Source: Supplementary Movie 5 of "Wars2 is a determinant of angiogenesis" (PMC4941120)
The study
The authors look for genes that influence blood flow and capillary density in the rat heart, and test one candidate, Wars2 (mitochondrial tryptophanyl-tRNA synthetase), in cultured endothelial cells, zebrafish embryos and rats.

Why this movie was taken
It is one of a set of time-lapse recordings of zebrafish embryos, comparing controls with embryos given 0.5 or 1.0 ng of a morpholino that blocks translation of wars2 mRNA. This is a 1.0 ng embryo, injected at the one-cell stage, in the closer 'vessel detail' view. The line is Tg(flk:EGFP), in which endothelial cells, the cells lining blood vessels, are fluorescent; here the signal is shown in grey. The embryo is alive, lightly anaesthetised and held in low-melt agarose. There is a single panel of 71 frames. Recordings began at 20 h post fertilization; the frame interval, end time and scale are not given.

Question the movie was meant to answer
How do the trunk vessels, including the intersegmental vessels and the dorsal longitudinal anastomotic vessels, develop over time in an embryo given the wars2 morpholino?

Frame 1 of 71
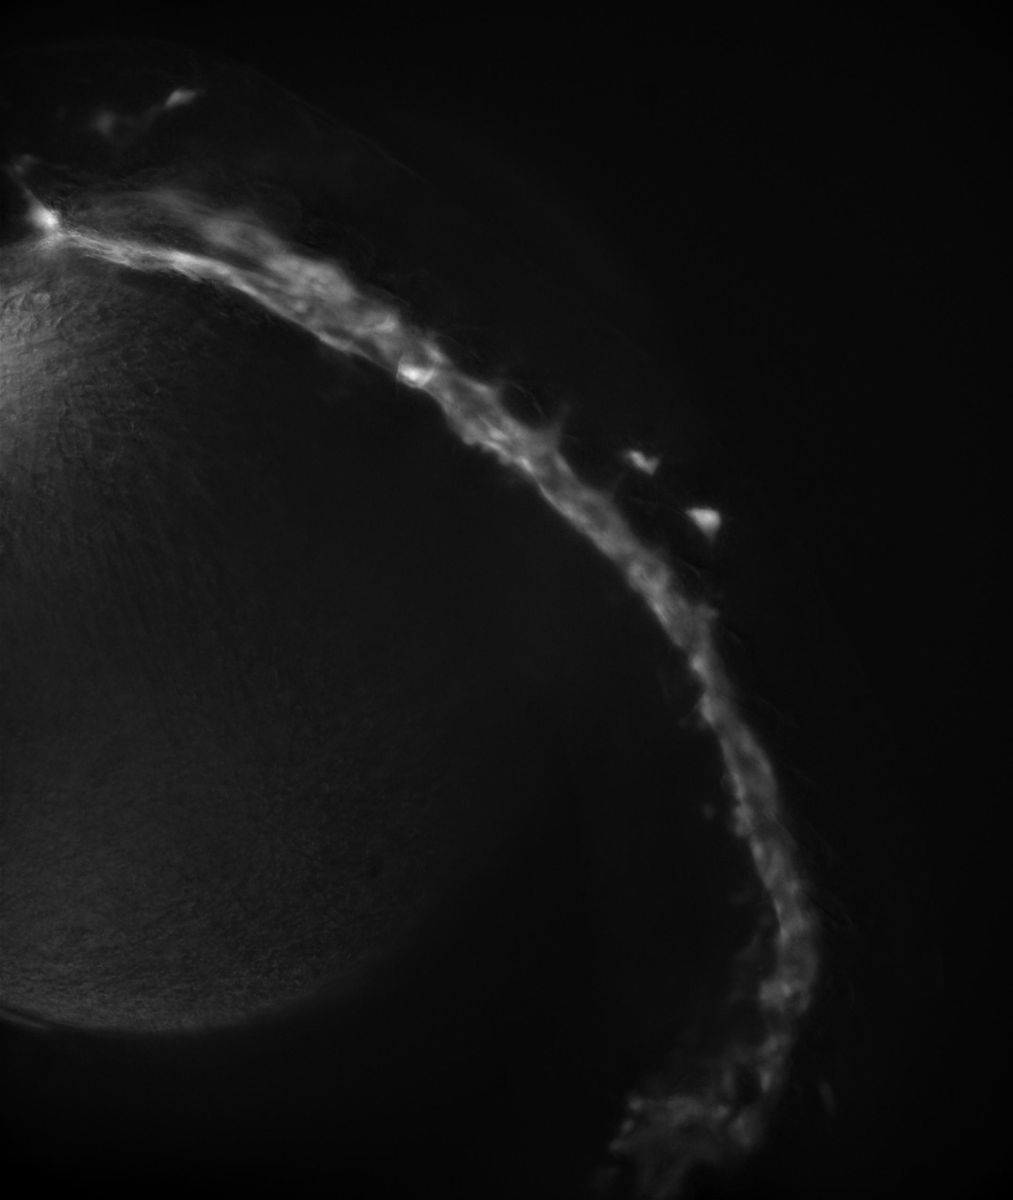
The endothelial cells of this embryo have assembled the main trunk axis and are only beginning to sprout from it. Flk:EGFP marks a nearly continuous cord curving over the yolk, the forming dorsal aorta and cardinal vein. Toward the head it splits into two strands, probably artery and vein separating, while near the tail tip the cells are still a loose, ragged population, fitting the head-to-tail order of vessel assembly. A few short spikes leave the dorsal side in the mid-trunk, probably the first intersegmental sprouts; no dorsal longitudinal vessel is visible. Two bright, isolated cells lie dorsal to the cord, with no visible link to it, and their identity is uncertain.

In normal embryos, VEGF from the somites draws tip cells out of the aorta between somites, with Notch signalling limiting their number. The sprouts climb to the dorsal neural tube, branch and fuse into the paired anastomotic vessels, and form lumens.

Wars2 loads tryptophan onto mitochondrial tRNA, so its knockdown should impair synthesis of respiratory-chain subunits. The test is whether sprouting, climbing and fusion then falter. Sparse sprouts are expected near 20 h, so this frame alone shows no defect; general delay or morpholino toxicity must also be considered later.

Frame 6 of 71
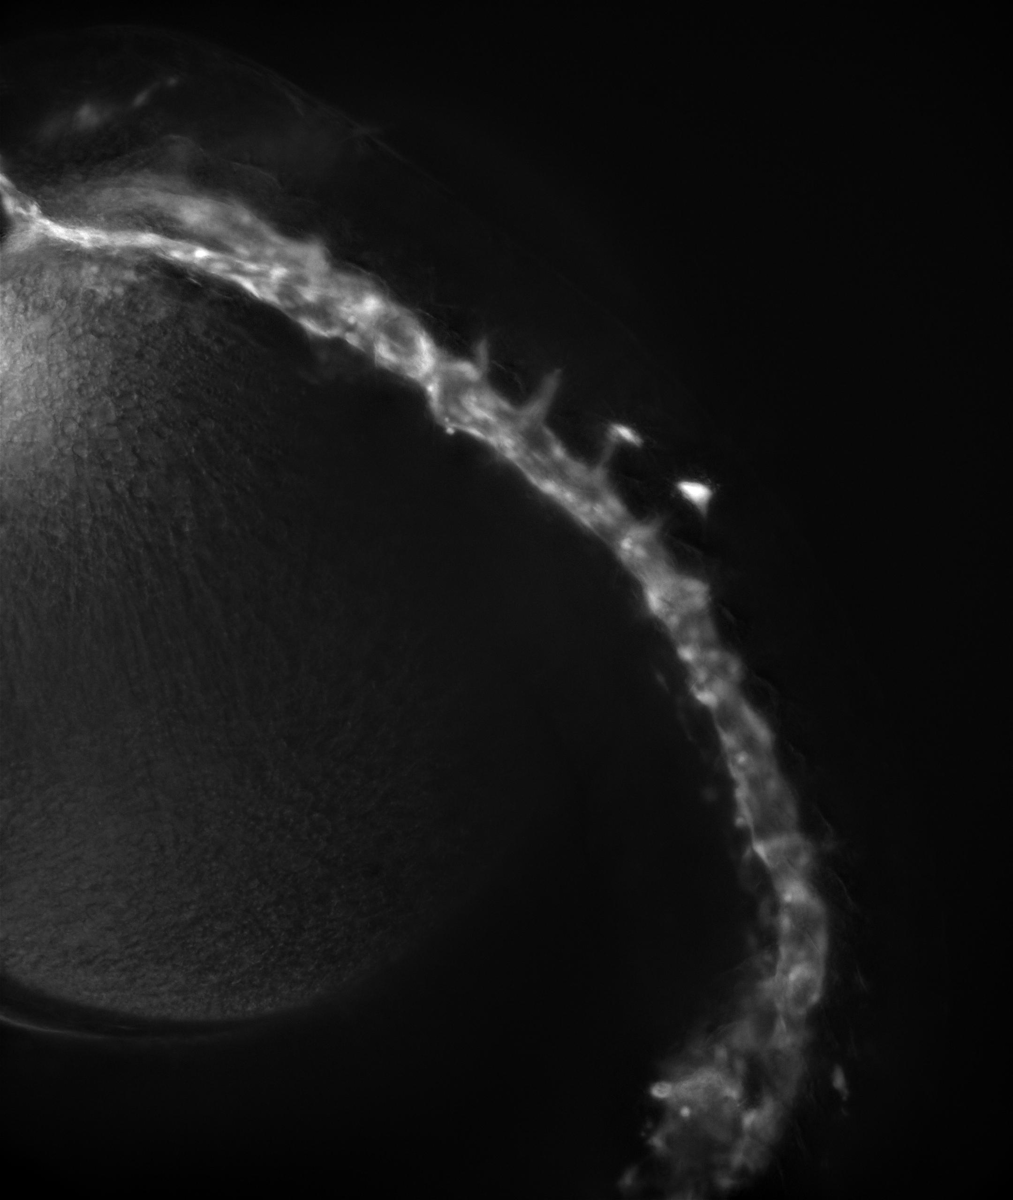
Tip cells in the mid-trunk are now driving segmental sprouting, so angiogenesis has started in this morphant. Two short spikes have lengthened into distinct dorsal processes, a third has become a thin stalk reaching the nearer of the two bright dorsal cells, and a small bump marks a probable fourth site tailward. Their fairly regular spacing fits guidance along somite boundaries, probably by VEGF and repulsive semaphorin cues. The nearer bright cell may therefore be part of an intersegmental sprout, although overlap in projection could mimic a link; the other remains separate.

The axial cord has also broadened and gained dim centres outlined by brighter cells, most clearly beside the leading sprouts. This suggests endothelial rearrangement and perhaps early lumen formation, but flow cannot be judged. Flk:EGFP looks stronger, probably from reporter accumulation, though a focus change may contribute. Tail cells are packing more densely.

Sprout initiation thus survives the knockdown, perhaps supported by glycolysis, which powers tip cells in other systems. Climbing and fusion remain untested.

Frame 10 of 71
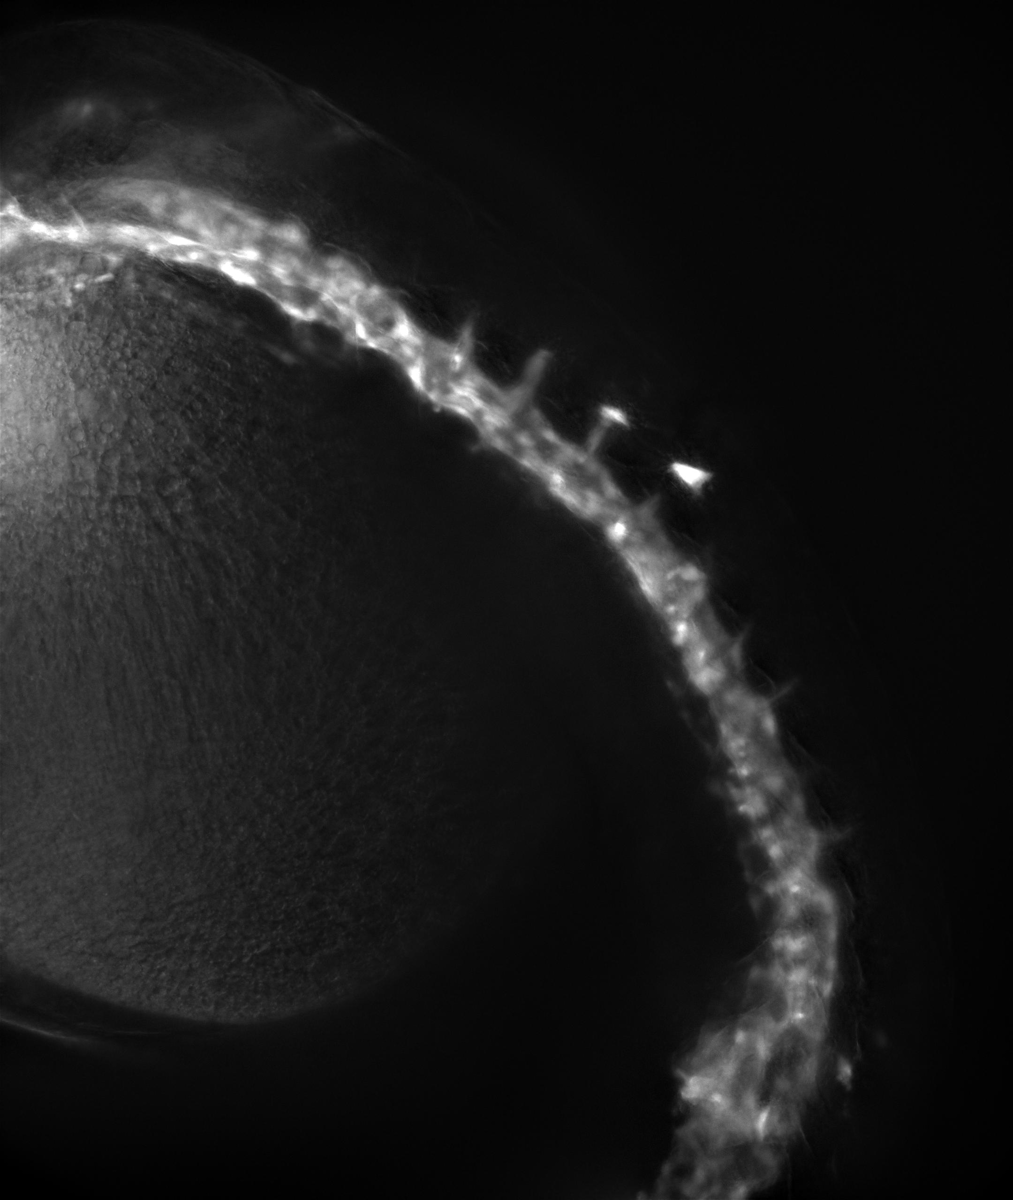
Sprout initiation is now spreading tailward, while the first mid-trunk sprouts advance little. Three fine new spikes leave the dorsal side of the posterior cord at intervals and the probable fourth site is now a small point, so more posterior endothelial cells are becoming tip cells, probably as younger somites begin to provide VEGF. The leading sprout is broader but barely longer, and its neighbour headward remains short. This could reflect cell bodies moving into the stalks, a normal pause near the horizontal myoseptum, or a first sign of slow climbing; without a control or a time scale, these cannot be separated.

The nearer bright cell stays on its stalk as the tissue shifts, strengthening the case for a real connection; the other remains separate.

In the cord, endothelial cells line up into a bright ventral strand with dark gaps between it and the dorsal cells, suggesting continuing artery–vein segregation, though open lumens are unproven. Faint processes below the anterior cord may be venous cells moving ventrally. Tail cells are spreading into a looser mesh, probably the early caudal venous plexus.

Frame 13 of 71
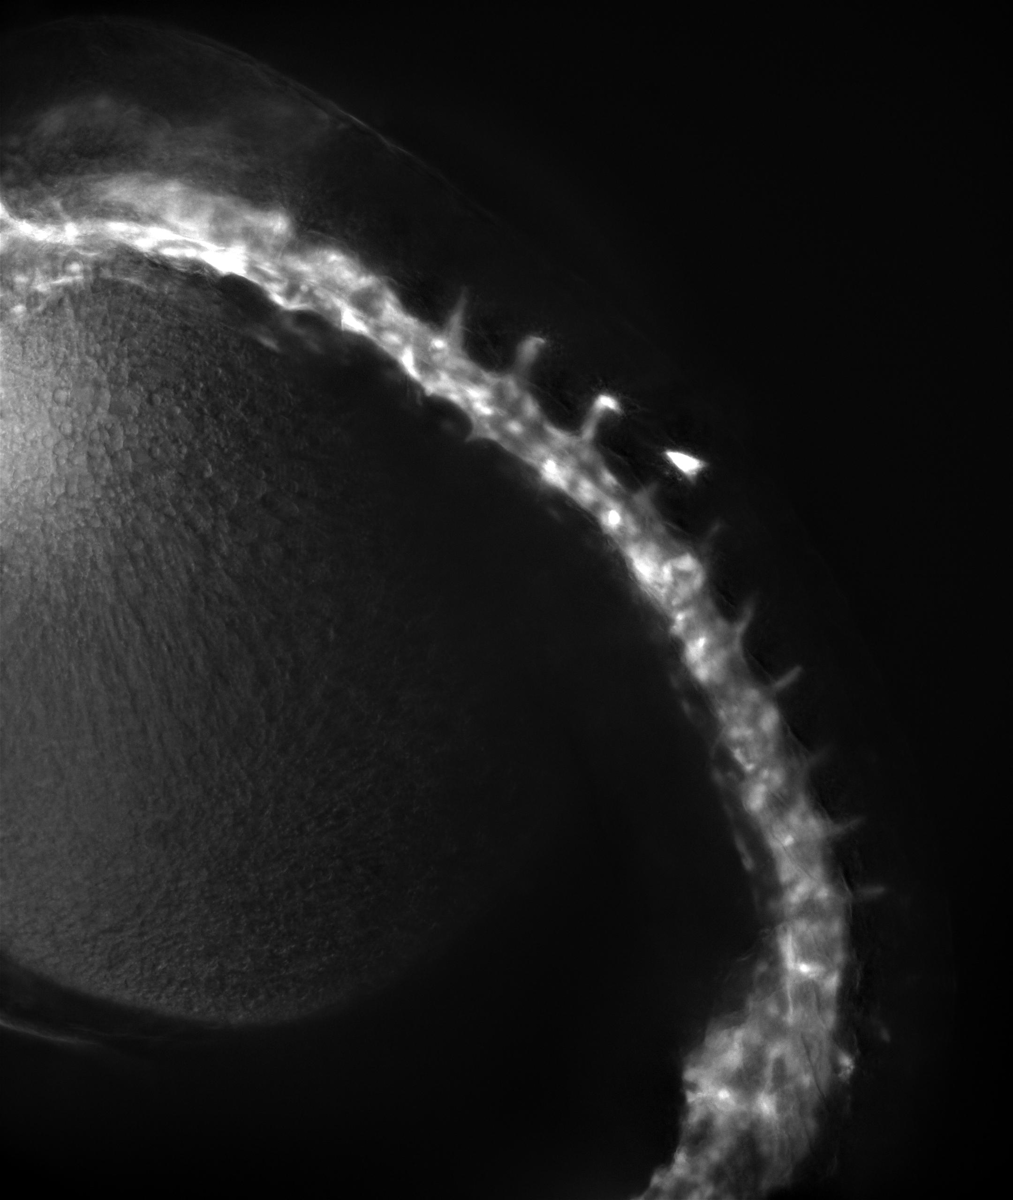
Sprout initiation has now reached much of the posterior trunk, so the tip-cell programme is still advancing tailward under wars2 knockdown. The earlier posterior spikes have lengthened modestly, and fine new ones fill gaps and extend the series toward the tail, probably tracking somite maturation.

Among the older sprouts, the headward neighbour has finally lengthened, while the formerly leading sprout has gained little height and its tip now hooks sideways. The third sprout's stalk is thicker and brighter and runs straight into its bright dorsal cell, strengthening the view that this cell is its tip. Bending may mean that tip cells are probing laterally, perhaps at the horizontal myoseptum; it is not yet anastomosis, because no neighbours touch. A normal pause and a climbing defect both remain possible.

Endothelial cells also form a pointed ventral protrusion below the mid-trunk cord, and a thin ventral strand is separating from the posterior cord, probably venous remodelling.

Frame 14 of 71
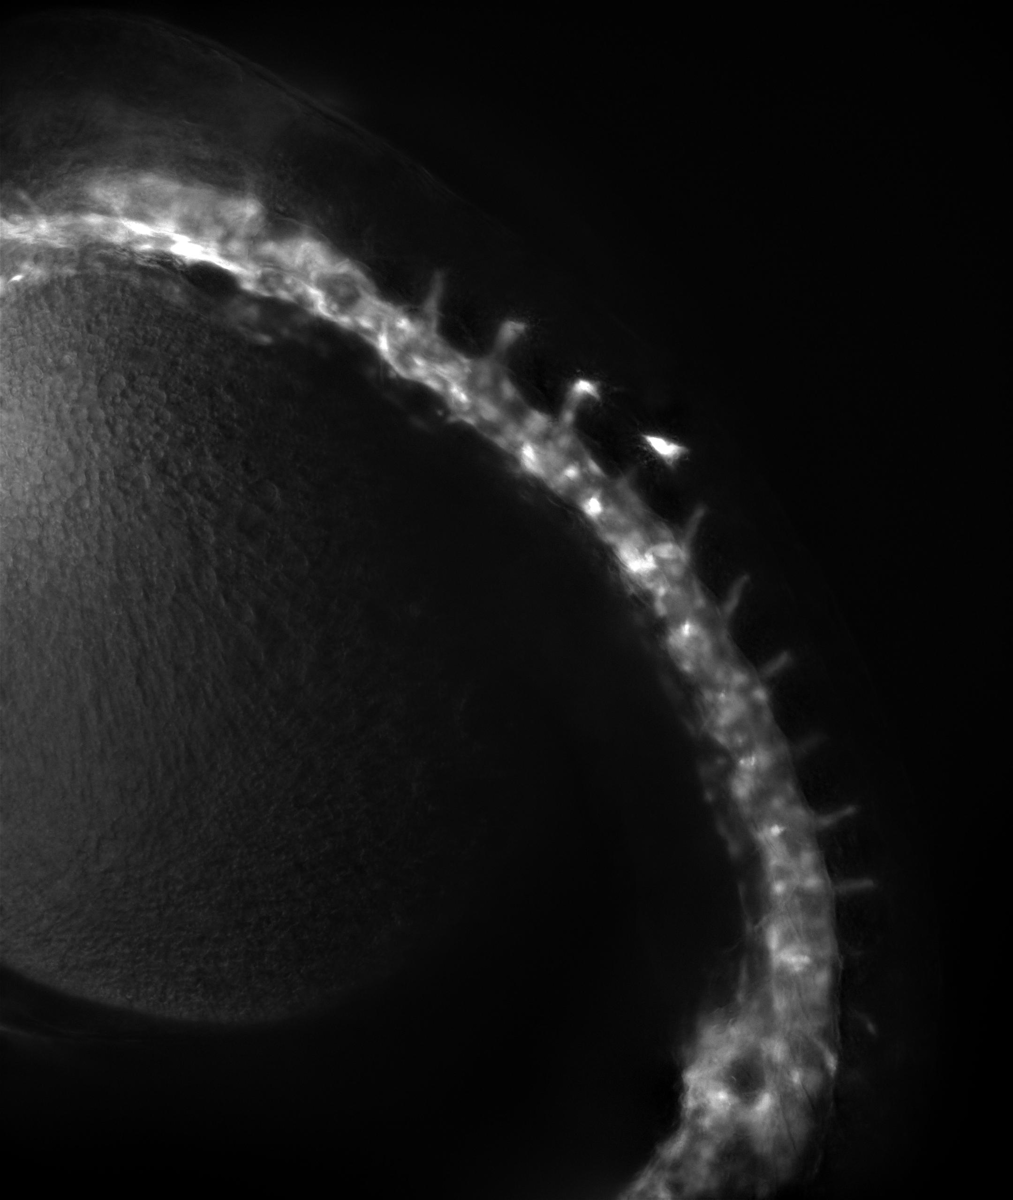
The endothelial pattern barely advances over this single step, and most apparent changes come from a shift of the embryo and probably of focus, which also dims the whole view at once. Little growth or retraction can therefore be read from it. Tailward of the isolated cell, a spike that was faint and short now appears as a distinct process, and the two most posterior clear sprouts look longer and firmer; these tip cells are probably seen better rather than having grown suddenly. They confirm that the sprout series is well populated toward the tail.

The leading sprout keeps its sideways, widened tip and its older neighbours are little changed. Fine hairs around the bright tip cell look like filopodia, so it is probably still sensing its surroundings. One such step says nothing about stalled climbing.

The pointed ventral protrusion is now only a thin stub, and a clearer dark gap appears among the tail endothelial cells. The protrusion may have retracted and the gap may be a loop of the forming venous plexus, but either could have left or entered focus. The isolated dorsal cell remains unlinked.

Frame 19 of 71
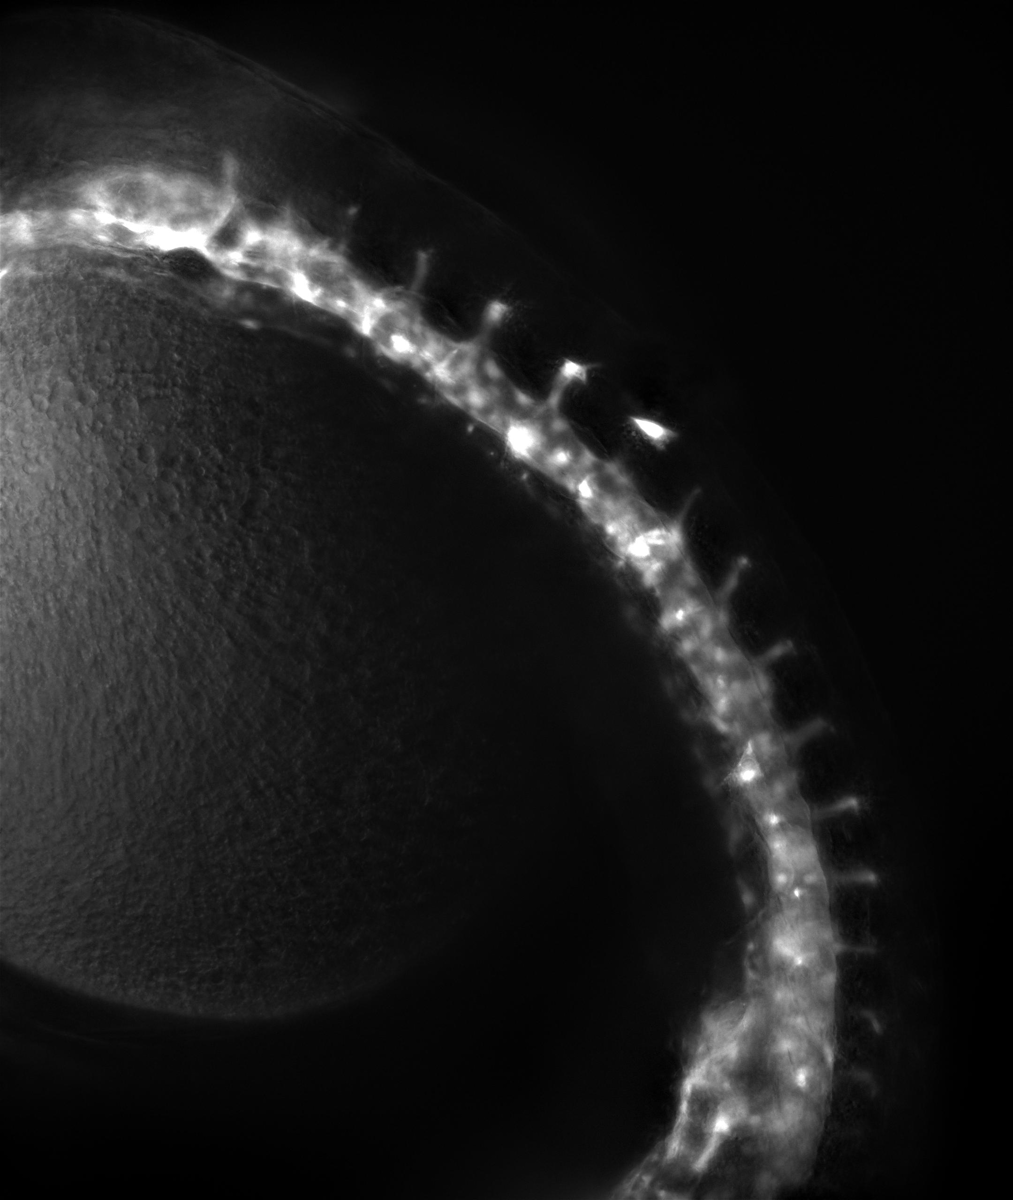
The sprouting programme now extends in both directions from the mid-trunk, while the first-formed sprouts still climb very little. Toward the head, a small bump on the cord has lengthened steadily into a tall sprout, with finer processes behind it. My tailward-wave description was therefore incomplete, although a focus change may help reveal these cells. Posterior sprouts have thickened and several have knobbed tips, probably as cell bodies follow the leading protrusions, and another fine sprout has joined the series. Two small hooks nearer the tail have no clear stalks.

The old leader's sideways tip has rounded up and now bears radiating filopodia, so its bend was probably transient probing. Its tip cell remains active without advancing, which suggests slowed climbing or a prolonged pause rather than lost motility. No neighbours touch, and the isolated cell remains unlinked.

In the tail, ventral endothelial cells have surrounded a new gap and stretched into strands, while the space separating them from the dorsal cord has widened, consistent with venous-plexus remodelling.

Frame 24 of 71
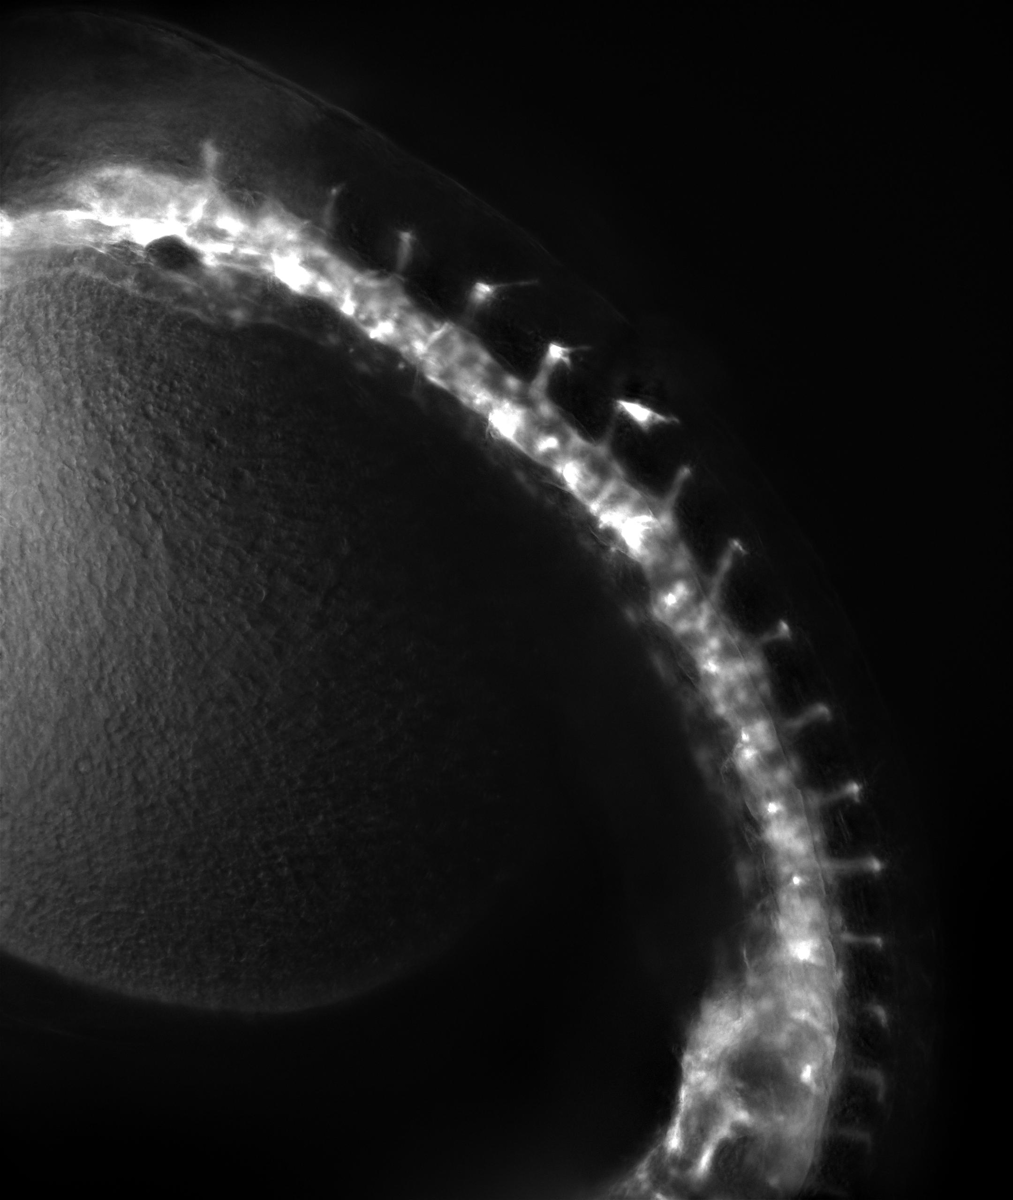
The older tip cells are exploring again, and the gap in the segmental series appears to be closing. A fine stalk now rises from the cord to the supposedly isolated dorsal cell. That cell is therefore probably part of an intersegmental sprout whose stalk was too thin or out of focus earlier, although overlap in projection remains possible.

The old leader has sent out a long, slender process obliquely tailward and dorsally, and the bright tip cell beside it extends a shorter one in the same general direction. Both are probably actin-rich extensions. Their cell bodies have climbed little, so protrusion persists while net ascent lags; no neighbours touch, so anastomosis has not begun.

Toward the tail, one hooked process now has a visible stalk and another faint sprout has appeared, so initiation continues. Endothelial cells there surround a wider, rounder gap, and a second gap below the anterior cord is clearer, consistent with venous remodelling rather than proof of open lumens.

